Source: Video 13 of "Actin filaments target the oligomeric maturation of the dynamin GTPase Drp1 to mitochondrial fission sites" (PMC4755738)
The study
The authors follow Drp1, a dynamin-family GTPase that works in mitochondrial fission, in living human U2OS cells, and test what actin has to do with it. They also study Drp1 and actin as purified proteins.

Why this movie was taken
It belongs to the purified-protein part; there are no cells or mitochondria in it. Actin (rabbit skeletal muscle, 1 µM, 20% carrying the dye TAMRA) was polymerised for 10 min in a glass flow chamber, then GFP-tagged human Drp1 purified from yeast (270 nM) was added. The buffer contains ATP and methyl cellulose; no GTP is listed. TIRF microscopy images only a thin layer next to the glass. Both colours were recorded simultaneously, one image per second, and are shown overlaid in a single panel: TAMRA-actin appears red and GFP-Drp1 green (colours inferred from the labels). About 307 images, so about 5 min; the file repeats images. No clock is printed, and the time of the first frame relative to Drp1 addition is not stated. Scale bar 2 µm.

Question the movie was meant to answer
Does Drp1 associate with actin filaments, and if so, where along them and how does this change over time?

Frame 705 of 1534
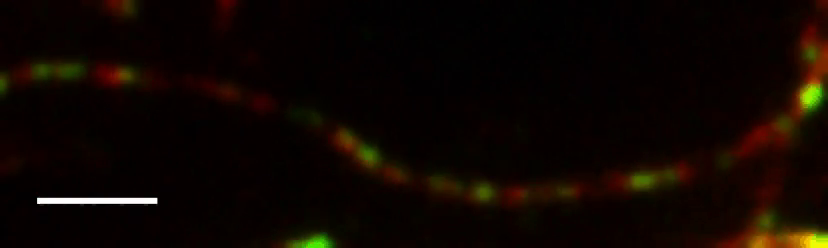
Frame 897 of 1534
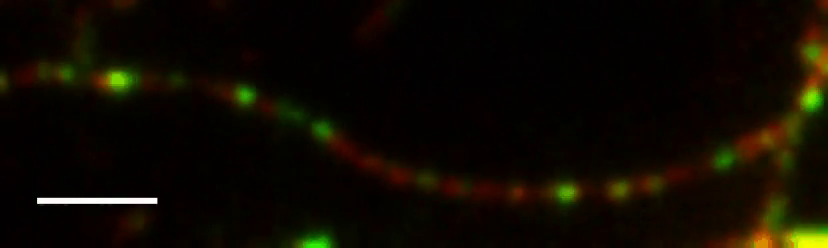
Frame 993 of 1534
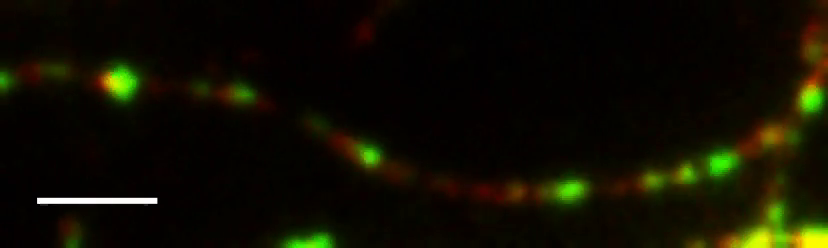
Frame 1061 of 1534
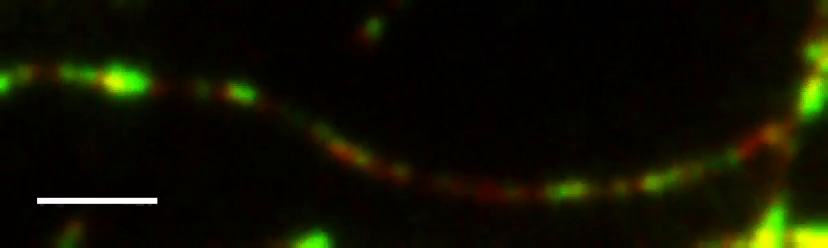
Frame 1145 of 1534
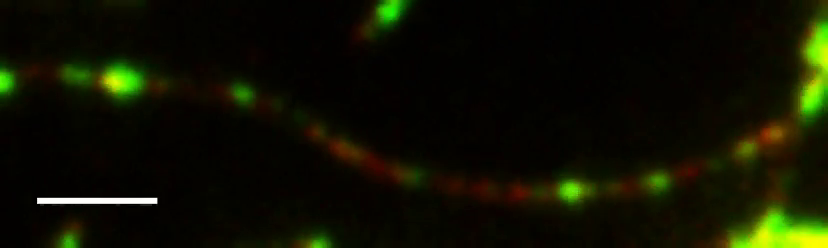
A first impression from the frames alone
Drp1 spots repeatedly leave the gap edge in the same direction. Seen: GFP-Drp1 brightens at one edge of the gap, and spots then turn up progressively farther toward mid-filament. The notes follow three such cases (a part about 0.4 µm farther by 140 s, a cluster moving about 1 µm at 154-178 s, and a shift at about 172-199 s). The sheets suggest a further outward step between frames 993 and 1145. All run away from the gap while the TAMRA pattern stays still. Unbiased diffusion should give returns as well as departures. Inference: the gap edge may be a filament end or defect that keeps seeding oligomers, with the end acting as a reflecting boundary, or motion may be biased by filament polarity or by binding ahead and loss behind. Spot identity across the sheets and the defocus is not certain, and few events are available.

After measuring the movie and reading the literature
Drp1 spots wander both ways along actin
On one stationary actin filament, spots of the mitochondrial-fission protein Drp1 moved mostly away from a dim gap for about a minute, but over the whole five minutes 9 tracked pieces moved outward and 6 moved back, so the direction is not fixed.

This is one filament in one movie. No second filament, polarity mark or sparse labelling is available, so cause cannot be tested, and one test of my own reading came out against it: simple free diffusion explains the striking minute poorly.

Purified GFP-Drp1 settles on a TAMRA-actin filament with a dim gap. The first reader saw spots repeatedly leave the gap edge in one direction, and suspected a seeding filament end or polarity-biased motion.

A kymograph from all 307 images shows that motion is real: spots shift by up to 1.2 µm while actin registration stays within 0.07 µm and neighbouring green spots stay put. In images 122-186, 7 of 8 track pieces move outward and none inward, at about 17 nm/s, in all eight tracker settings. The gap edge takes part: 3 of its 4 pieces go outward, and 3 of the 7 outward pieces begin there; 4 are first seen farther in.

The direction does not last. In images 193-229, still within the claimed span, 3 of 7 pieces go inward and 1 outward; at the edge 3 of 5 go inward and none outward. Over the movie 9 of 28 go outward, 6 inward and 13 neither, with mean step near zero. 'All run away' is therefore wrong. A focus loss separates the two spells, so the switch was not watched.

The minute was picked after seeing it. Corrected for choosing a window, free diffusion gives p about 0.015, and sign-flip tests give 0.004-0.11 depending on assumed memory. Displacements at 24 s exceed linear growth. I keep a temporary collective push at 0.2, and persistent but undirected motion at 0.6. Merging spots and linking errors may add persistence; that was not separately tested.

A free end acting as a mirror is disfavoured: spots appear in the gap and GFP later fills it. A hidden sliding filament is disfavoured by uncorrelated 1-s steps, though weak slow co-motion (0.15 at 10 s) leaves it open. Fixed polarity is disfavoured by the reversal.

The paper reports even binding and shows five stills (Fig 8D), without measuring motion on actin. The nearest opened result is Lamellipodin oligomers diffusing along actin (PMC4543927). What remains new is Drp1 as the mover and the short one-way spell. A key Drp1-actin follow-up could not be opened, so earlier reporting is possible. Videos 14 and 15 cannot test direction.

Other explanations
1. Temporary outward push: cooperative assembly, crowding, or binding ahead with loss behind (about 0.2). For: 7 of 8 pieces outward, edge included; p about 0.015 after scanning. Against: 3 inward to 1 outward afterwards; 20-step-block p 0.11. A focus loss (images 187-192) separates the two spells, so the switch itself was not watched.
2. Fixed filament polarity (about 0.05). Against: reversal on the same stretch. Not directly tested.
3. Gap edge as a free end, reflecting and seeding (about 0.07). For: the edge spot is often bright; 3 of 7 outward pieces begin there. Against: pieces first seen within the gap (5.04, 5.21); late GFP across it (96 at s=5.0, 149 at 5.2, images 250-306); 3 of 5 edge pieces inward at 193-229. In images 106-112 the 5.9 spot moves toward the edge as a filament fragment touches, so the edge spot may have arrived from elsewhere. Whether the actin is continuous under the gap is untested.
4. Unseen moving filament carrying spots (about 0.05). Against: simultaneous step correlation -0.03 over 286 pairs in the window. At lag 10 over the whole movie it is +0.15 (287 overlapping pairs), so weak slow co-motion is not excluded.
5. Fixed sites brightening in turn (about 0.03 for main tracks; not excluded in the dense late signal). Drift/focus alone: below 0.01 for the motion.

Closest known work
Nearest, opened: PMC4543927. Purified Lamellipodin oligomers bind and diffuse linearly along actin filament sides in TIRF; it cites the same for VASP tetramers (Hansen and Mullins 2010, not openable). Same: an oligomeric side-binder moving on a filament without a motor. Left as new: the protein (Drp1) and a temporary same-direction spell on one filament.
PMC4755738 (opened): source; even binding and bundling, no motion analysis on actin.
PMC12402178 (opened): anillin diffuses on microtubules, a different track.
PMC4386032 (opened): yeast dynamin Vps1 binds and bundles actin; no motion on purified filaments in passages found.
PMC11506546 (opened): tropomyosin clusters; no match for diffusion.
PMC6287813: search result only.
Hatch et al. 2016 (Drp1 and actin): recalled id not in the open collection, title search did not find it; unchecked, so prior report of Drp1 motion on actin cannot be excluded.

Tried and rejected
My earlier argument that the edge zone had no bias (0.0004±0.0077, images 122-229) is withdrawn: split by period it is +0.017 then -0.032, averaging out. My earlier simulation with free re-seeding (0 of 200) was replaced by one on the real track schedule. Space-time correlation asymmetry showed inward at images 70-121 and outward at 122-186, but red gave shifts too and large lags jumped between peaks, so it is not used. Drift was tested and rejected. Video 14 is too short.

